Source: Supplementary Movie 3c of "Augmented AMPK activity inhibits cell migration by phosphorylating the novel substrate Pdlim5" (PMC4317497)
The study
The authors study AMPK, an energy-sensing kinase, and one of its substrates, the actin-associated protein Pdlim5, in cultured mouse cells. They scratch cell layers, film the cells at the wound and test whether AMPK activity affects how they move.

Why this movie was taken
It is one of a set of four comparing wild-type mouse embryonic fibroblasts (MEFs) with MEFs lacking both AMPK alpha subunits (alpha1 and alpha2), each without or with the AMPK activator AICAR (1 mM). By the caption's order this one should be AMPK-null MEFs without AICAR; the caption gives letters for AICAR but does not spell out the genotype of each. Cells were plated on collagen-coated glass and scratched with a pipette tip 8 h later. Single panel, differential interference contrast, no fluorescent marker. The cell layer is at the bottom and the cell-free scratch above; the dark corners are outside the illuminated field. One image every 5 min for 8 h in total. No clock or scale bar is visible.

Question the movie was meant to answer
How do cells without AMPK behave at a scratch edge when no activator is added?

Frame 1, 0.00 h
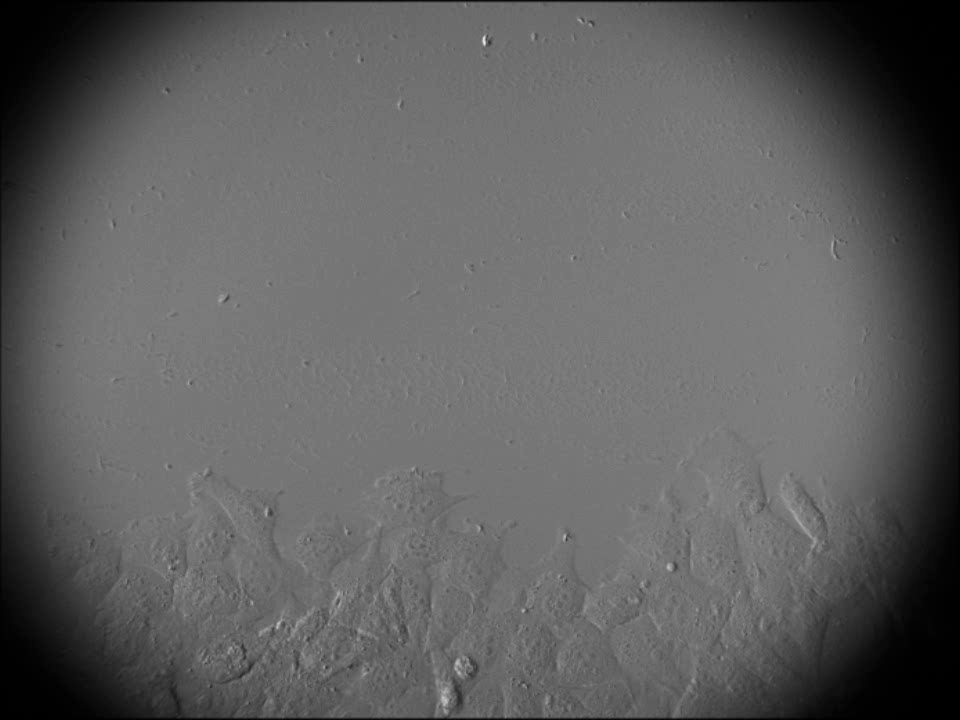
These fibroblasts, most likely lacking both AMPK alpha subunits, border a scratch that has removed their neighbours and opened collagen-coated glass to them. Fibroblasts normally enter such a gap by Rac- and Arp2/3-driven actin assembly, which pushes out a flat lamellipodium; integrins anchor it to collagen, while myosin II contracts the body and rear adhesions let go. In these cells AMPK is thought to tune that machinery partly by phosphorylating Pdlim5, a protein on actin filaments. With no AMPK and no activator, the movie asks whether edge cells can still polarise and crawl, and sets the baseline for judging whether AICAR acts through AMPK.

The layer is already attached and spread: cells behind the edge lie flat and closely packed, with granular cytoplasm around the nuclei, and only a few are rounded and thick, perhaps dividing, damaged or loosely attached. The front is uneven. Some edge cells extend thin, ragged sheets and short spikes into the gap, the broadest belonging to a cell well ahead of its neighbours, while a narrow, thick cell beside it is poorly spread. The gap itself holds no cells. These shapes suggest protrusion has begun, but one frame cannot separate new outgrowth from edges left by the scratch.

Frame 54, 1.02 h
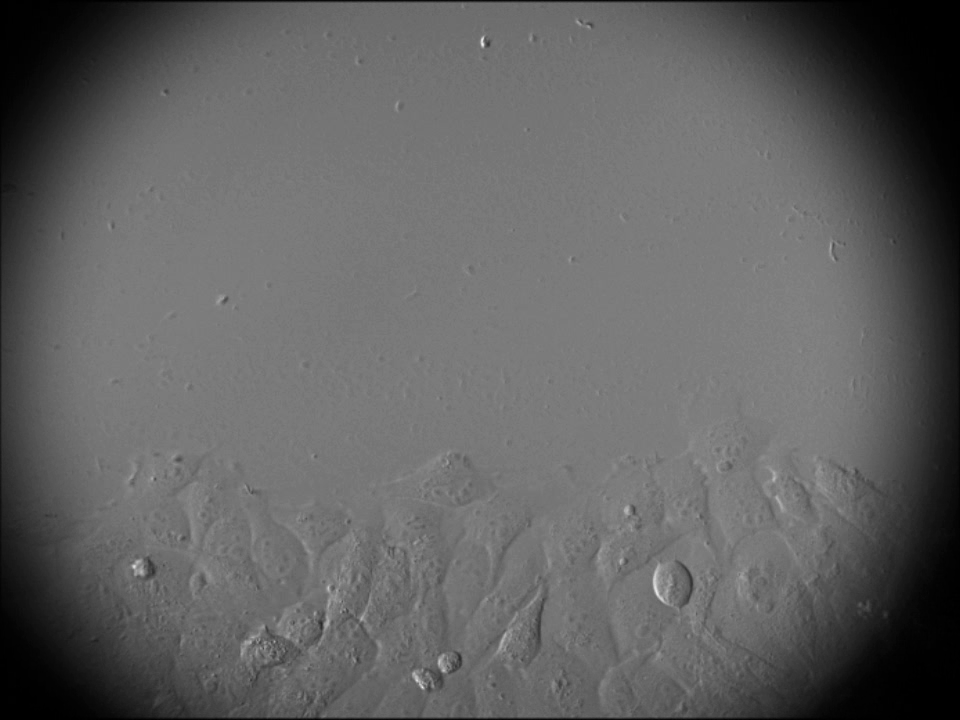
Edge cells are now actively crawling, so at least some of the protrusion I left open in the first note is genuine outgrowth. The fastest gain is in the recesses: cells between the leaders push thin sheets into the bays, while the foremost cells advance only modestly, leaving a more continuous front. The cell furthest ahead keeps a broad, faint lamella, and its granular, nucleus-containing body follows, so adhesion and contraction are moving the whole cell. The thick, narrow cell beside it flattens as neighbours draw level. Cells with free space probably keep Rac-driven actin assembly going there, while contact restrains their sides. If these are the AMPK-null cells, AMPK is not required for protrusion or body movement; whether it changes their speed needs the wild-type movie.

Behind the front, a flat cell thickens from about 0.67 h, draws into a spindle and becomes a smooth oval by 1.02 h. This is probably mitotic rounding, though division is not yet visible.

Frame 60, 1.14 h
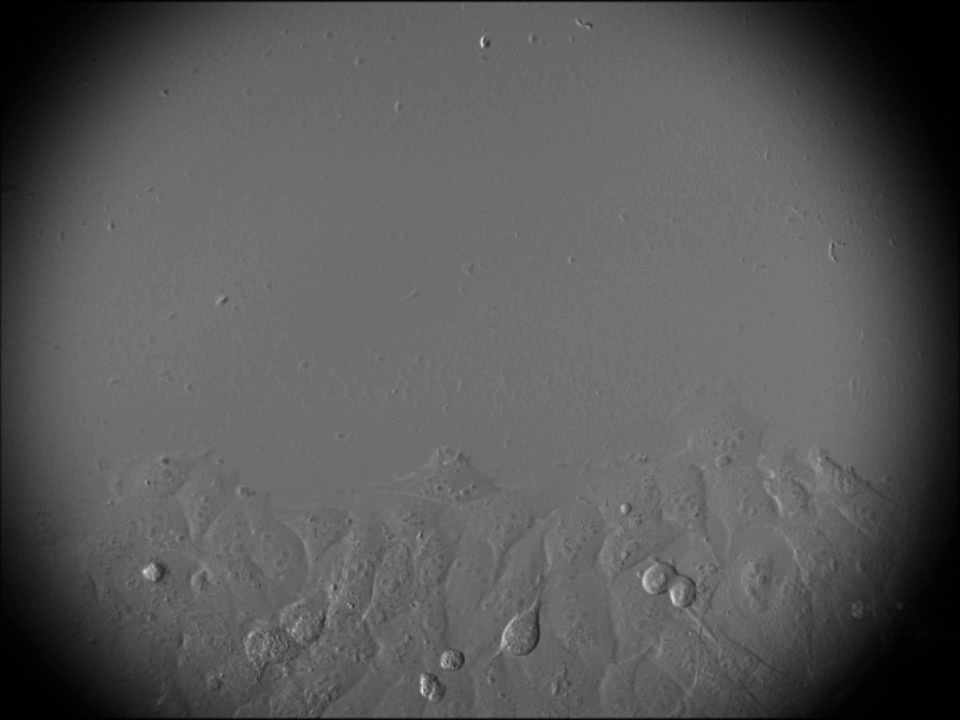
The oval cell behind the front has now divided, confirming that its earlier thickening was mitotic rounding. It gives way to two similar-sized round daughters pressed together, lying obliquely to the oval's former long axis rather than squarely along or across it. Anaphase and furrowing fell between successive images; an actomyosin ring probably made the cleft, but whether a midbody bridge still joins the daughters cannot be resolved. If these cells are AMPK-null, this cell at least could divide without AMPK.

A second cell, a thick spindle at 1.02 h, draws its body into a smooth teardrop with thin tails at both ends. It is probably releasing adhesions and stiffening its cortex for mitosis, though ordinary contraction remains possible.

The front gains little. The central leader changes from a broad granular body to a peaked triangle with concave sides, suggesting contractile tension between anchored points, while the foremost cell keeps its faint lamella. One division adds a cell but has not itself advanced the edge.

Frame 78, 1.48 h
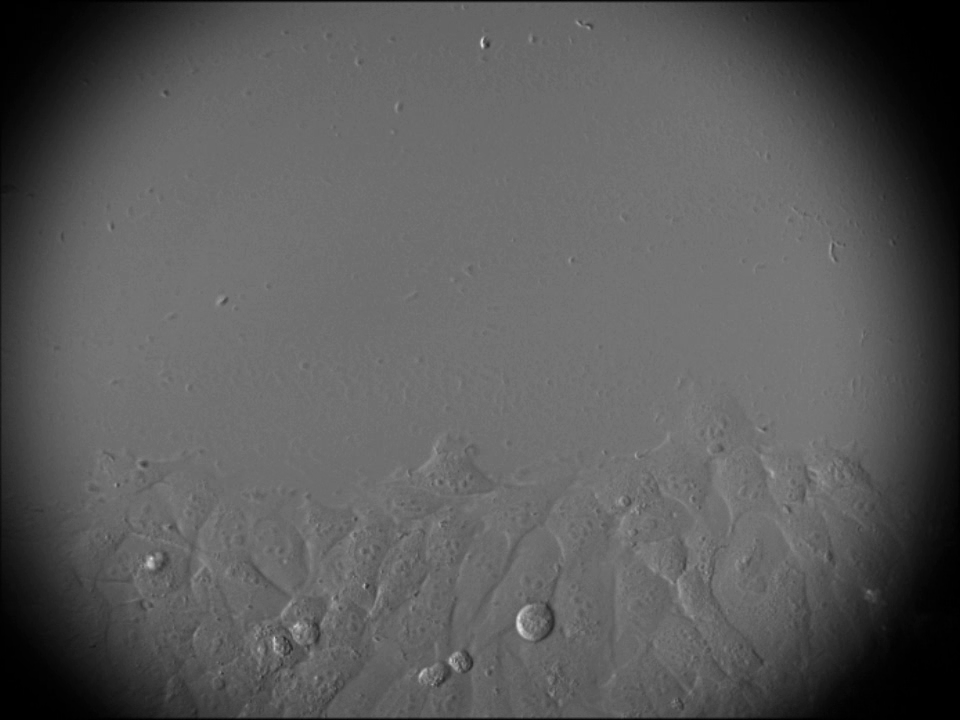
Two cells are now at opposite ends of mitosis: the new daughters are respreading while the second cell finishes rounding. The daughters stay round and thick until about 1.31 h, then flatten abruptly by 1.37 h and lengthen away from each other, one toward the gap and one into the layer, still touching at a narrow junction. As mitotic kinase activity falls, their cortex probably softens and integrin adhesions re-form, letting actin-driven edges spread. The narrow contact may hold a midbody bridge, but DIC cannot show whether abscission has occurred.

The teardrop cell loses its tails and becomes a smooth sphere between about 1.25 and 1.37 h, strengthening the mitotic reading over simple contraction. It has not divided, and its chromosomes cannot be staged.

The front changes little. The central leader keeps its concave sides and the foremost cell its faint lamella, so edge cells mainly remodel protrusions here. If AMPK is absent, post-mitotic respreading did not require it in these daughters.

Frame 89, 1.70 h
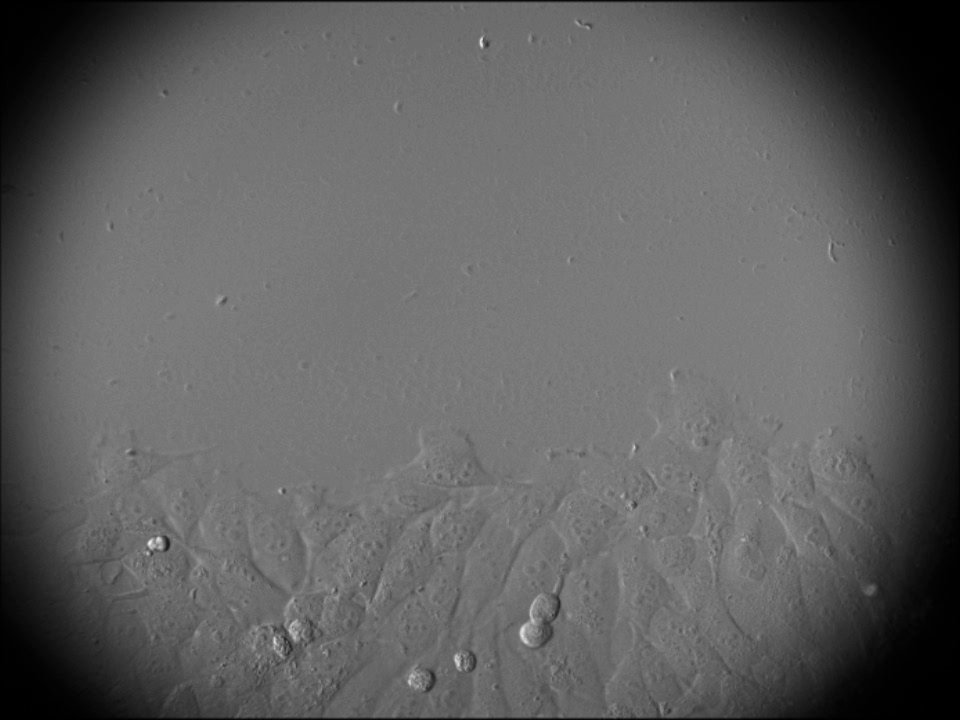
The second rounded cell has now divided, confirming that its teardrop-to-sphere change was mitotic rounding. It stays spherical until about 1.52 h, elongates toward the gap by 1.58 h, as expected when anaphase separates the chromosomes, and is two similar-sized round daughters by 1.70 h. An actomyosin ring probably made the deep cleft between them. The division axis lies roughly along the neighbouring elongated cells; in other cultured cells, retraction fibres left by the spread mother can orient the spindle this way, though none can be traced securely here.

The first daughters keep flattening, their thick margins fading into the layer as they regain adhesion.

At the front, the central leader's narrow peak broadens into a blunt lobe, and the foremost cell's lamella shifts sideways with small thick knobs at its margin, probably ruffles. Nuclei there move little, so these presumed AMPK-null cells reshape protrusions without much net advance.

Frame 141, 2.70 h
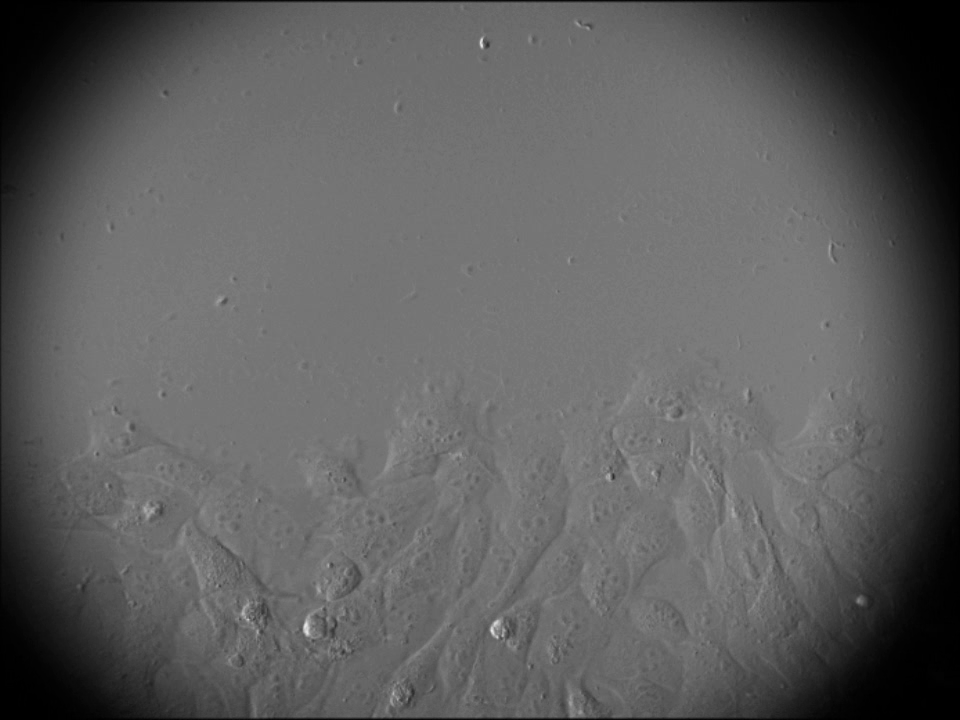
Edge cells now move from reshaping protrusions to net advance, and one shows the crawling cycle clearly. At 1.87 h this bay cell is a triangle with a tail wedged between neighbours. By 2.02 h its body is thick and near the front, by 2.20 h the tail has gone, and it then flattens behind a new ragged sheet. Probably myosin II contraction and loss of rear adhesions freed it, before actin-driven spreading resumed.

The central leader replaces its concave, tense outline with a broad fan of ruffles from about 2.02 h. Its nucleus follows into the gap, so this is translocation. Cells behind it elongate toward the front, perhaps pulled or crawling themselves.

The second pair of daughters respreads unevenly: the one nearer the gap elongates by 1.87 h, its sister flattens by 2.02 h.

If AMPK is absent, protrusion, rear release and body movement can still occur without it; their efficiency remains untested here.

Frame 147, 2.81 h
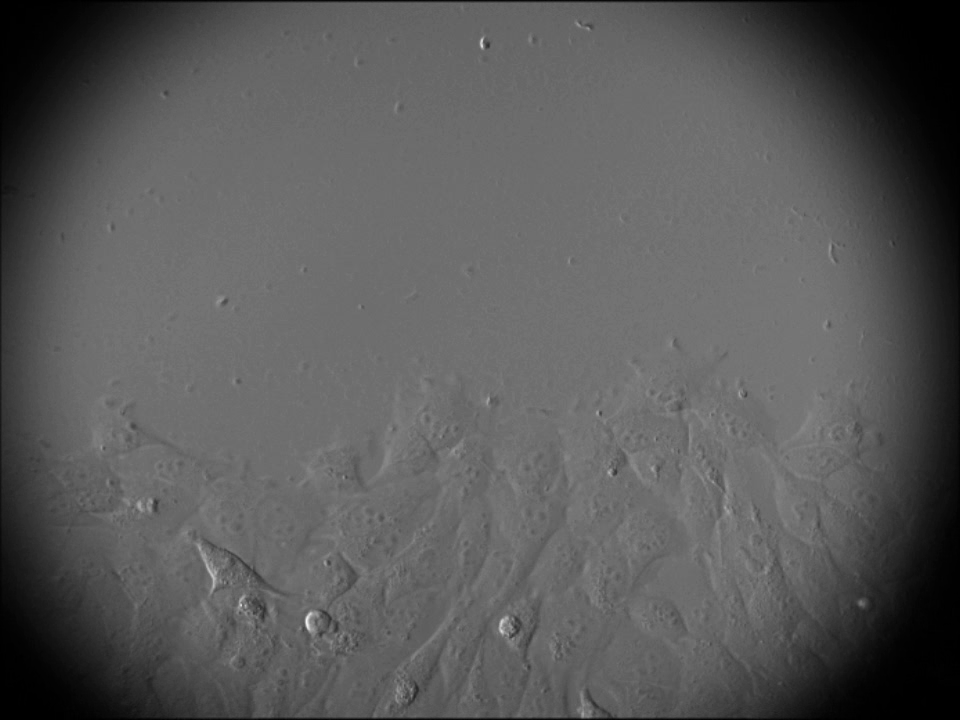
A broad cell several rows behind the gap contracts sharply while holding on at its corners. It keeps its triangular form to 2.72 h, then by 2.81 h has a narrow, thick body with concave sides drawn into thin points. Myosin II probably pulls the edges inward as weaker adhesions release, leaving the strongest anchored. The two earlier mitotic cells began rounding this way, but this one is still granular and has not become a sphere, so mitotic entry is only a possibility.

A thick, rounded cell nearby becomes flatter and more angular, so spreading and contraction occur side by side.

At the front, the foremost cell's broad lamella gives way to separate pointed arms, one knob-tipped, around a nucleus that barely moves. The sheet has probably withdrawn between persisting adhesions, although a slight focus change makes its faint margin uncertain. The bay cell flattens and widens. The front gains little: these presumed AMPK-null cells are mainly redistributing protrusion and tension.

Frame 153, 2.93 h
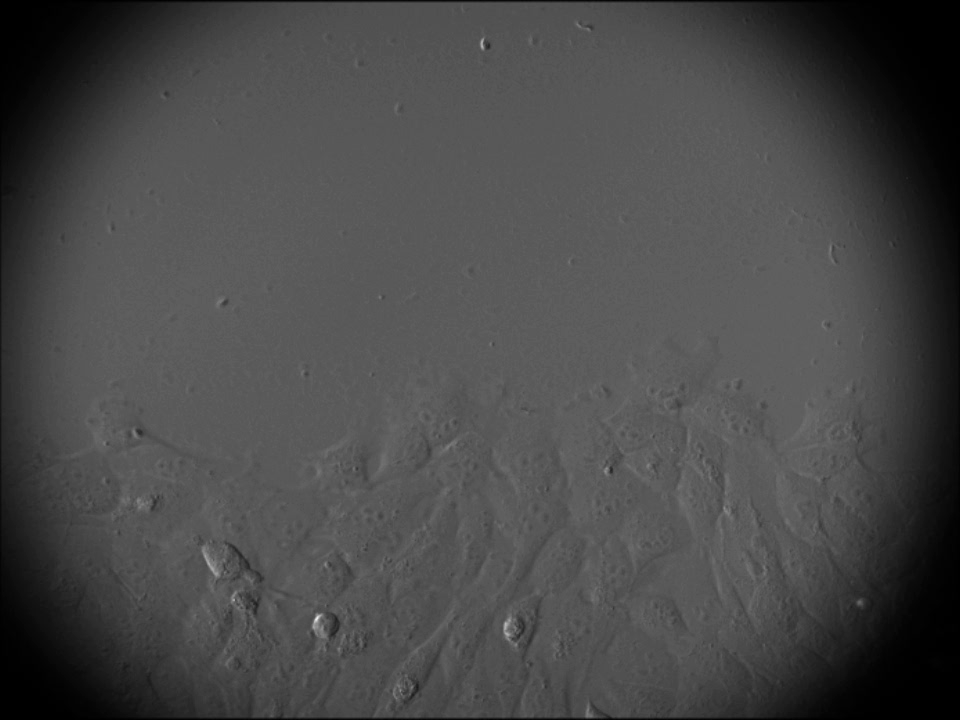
The contracting cell behind the front has gone from pulling on its corners to letting most of them go, which makes mitotic entry more likely. It is still triangular at 2.83 h, but by 2.93 h its body is a thick, smooth-edged oval with its gap-side point withdrawn and a short stub left toward its neighbours. Weaker integrin adhesions have probably been released while cortical actomyosin tightens and rounds the body. It is not yet a sphere and no chromosomes can be seen, so ordinary retraction remains possible.

At the front, the foremost cell shows a faint, two-lobed sheet where separate arms stood out before. Actin assembly may have filled in between anchored arms, but focus also shifted, so the withdrawal I inferred at 2.81 h may have been partly a sheet lost from view. Its nucleus hardly moves. These presumed AMPK-null cells are therefore still remodelling protrusions, with no clear net advance.

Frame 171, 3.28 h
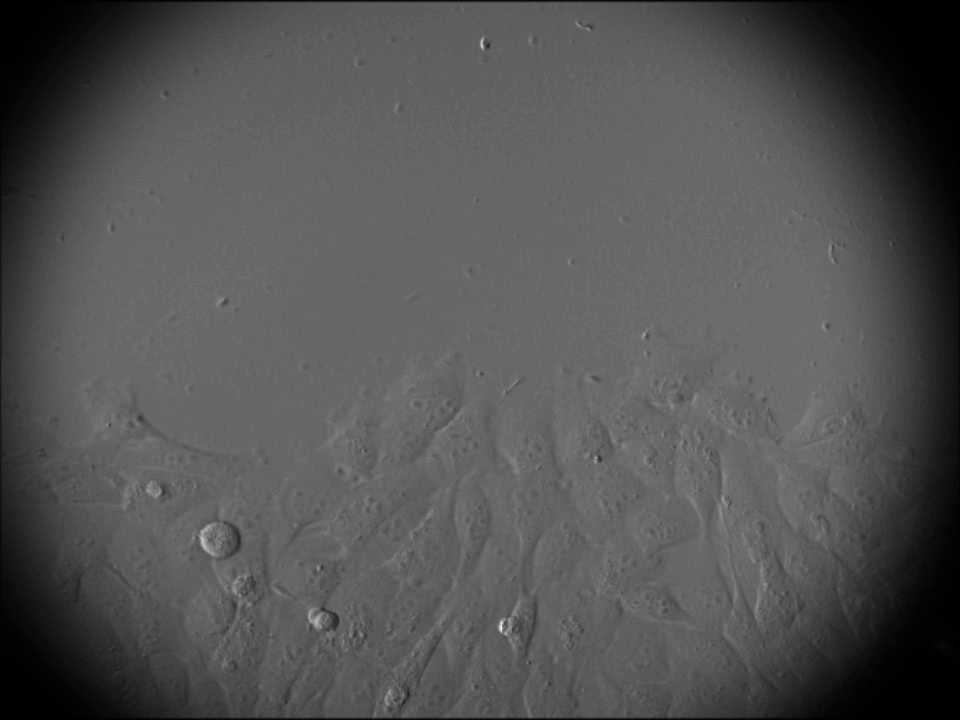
The contracting cell behind the front completes mitotic rounding. It is a smooth sphere with no visible stub by 3.05 h and holds that shape to 3.28 h. This makes ordinary retraction unlikely: osmotic swelling against a stiffened actomyosin cortex probably keeps it round while the spindle assembles. It has not divided, and DIC cannot show its chromosomes. A smaller round body nearby is two-lobed at 3.28 h; it was already lobed and surrounded by fragments from about 1.8 to 2.7 h, so recurrent blebbing of a dying cell fits better than division.

At the front, cells beside the central leader push ragged sheets into the bays, and one granular body shifts modestly forward. Several followers become teardrops with narrowing tails, including one just behind the foremost cell, suggesting that myosin II squeezes their rears while adhesions there still hold. The foremost cell keeps its pointed lamella and nearly stationary nucleus. If AMPK is absent, these cells still polarise toward the gap, though this interval brings only modest, local advance.

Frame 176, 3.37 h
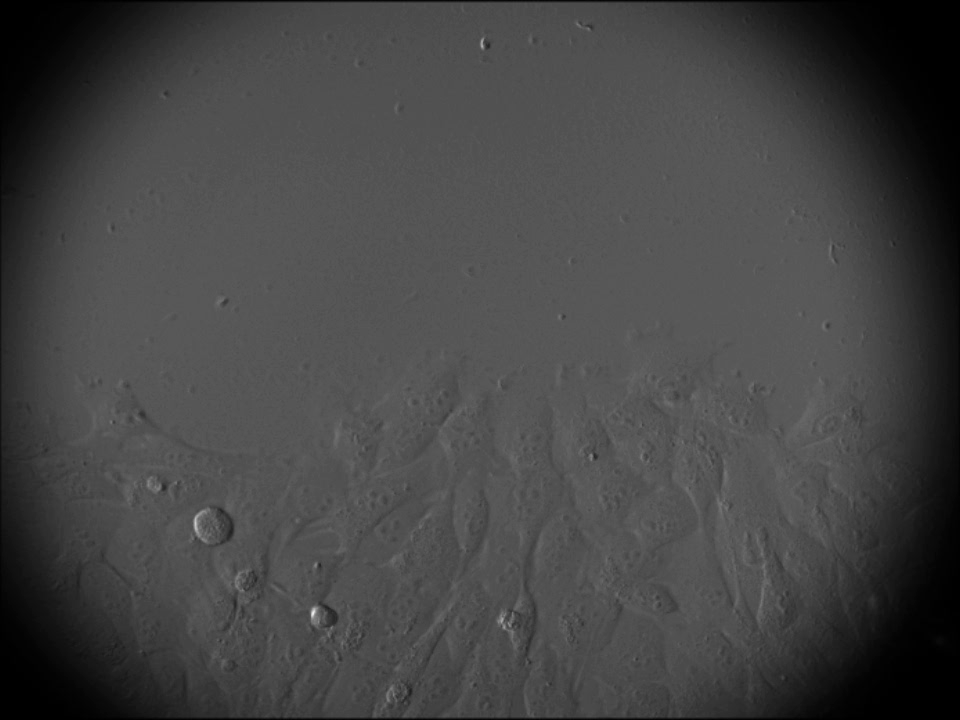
The mitotic cell remains a sphere, so it is probably still before anaphase, although DIC cannot stage its chromosomes. It shifts slightly toward the gap while its neighbours barely move, as expected if rounding has left it with few adhesions; this displacement is not crawling. The smaller lobed body looks single again, which argues against division and suits a dying cell whose blebs come and go.

Deeper in the layer, behind the foremost cell, a flat cell loses its long pointed tail and ends bluntly, probably because its rear adhesions released and myosin II pulled the tail in. The teardrop follower nearer the front keeps its tail, so its rear is still held.

Focus has shifted again, making the faint ruffled sheet ahead of the foremost cell unreliable as new growth; its nucleus stays almost in place. These presumed AMPK-null cells show local rear release but no clear advance of the front.

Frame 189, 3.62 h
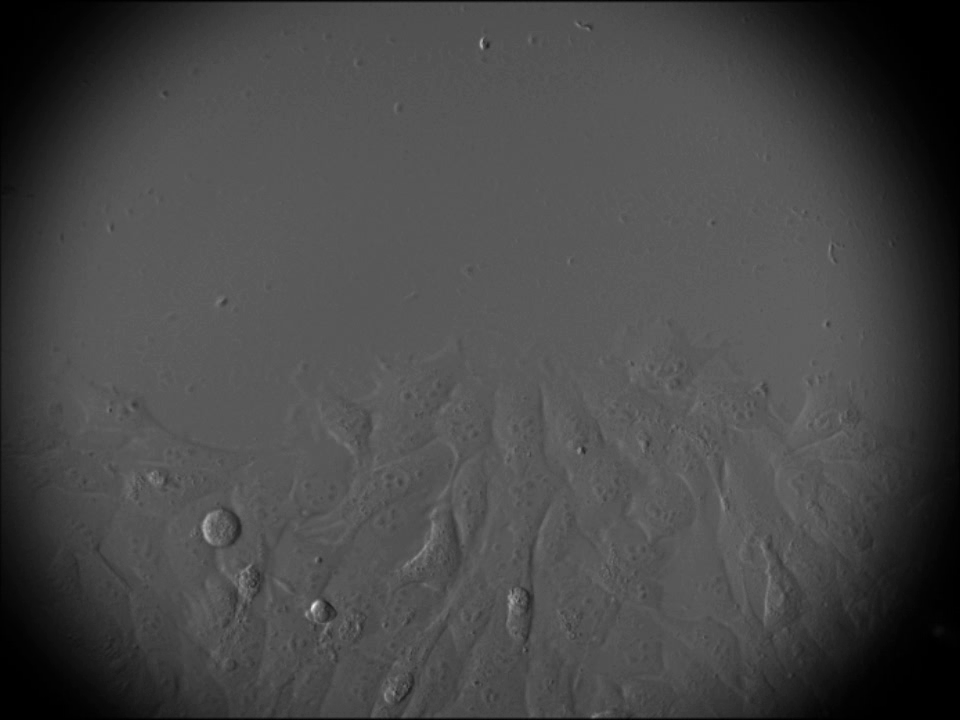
A third cell behind the front has abruptly contracted, much as the mitotic cells did before rounding. Flat and granular until 3.55 h, by 3.62 h it is a thick wedge with a concave side stretched between two remaining points, one toward the gap. Myosin II is probably shortening the body faster than its strongest adhesions release. Mitotic entry is plausible, but retraction alone could produce this shape.

The earlier mitotic cell is still an undivided sphere, and has been round for over half an hour, longer than the second cell was before it elongated. Its spindle checkpoint may still be delaying anaphase, but DIC cannot test this, and one cell cannot link the delay to AMPK loss.

At the front, the granular cell beside the central leader draws into a wedge by 3.51 h, narrow behind, then spreads ragged sheets into the bay by 3.62 h. This cell, presumed AMPK-null, thus contracts its rear while still protruding forward; the front as a whole gains little.

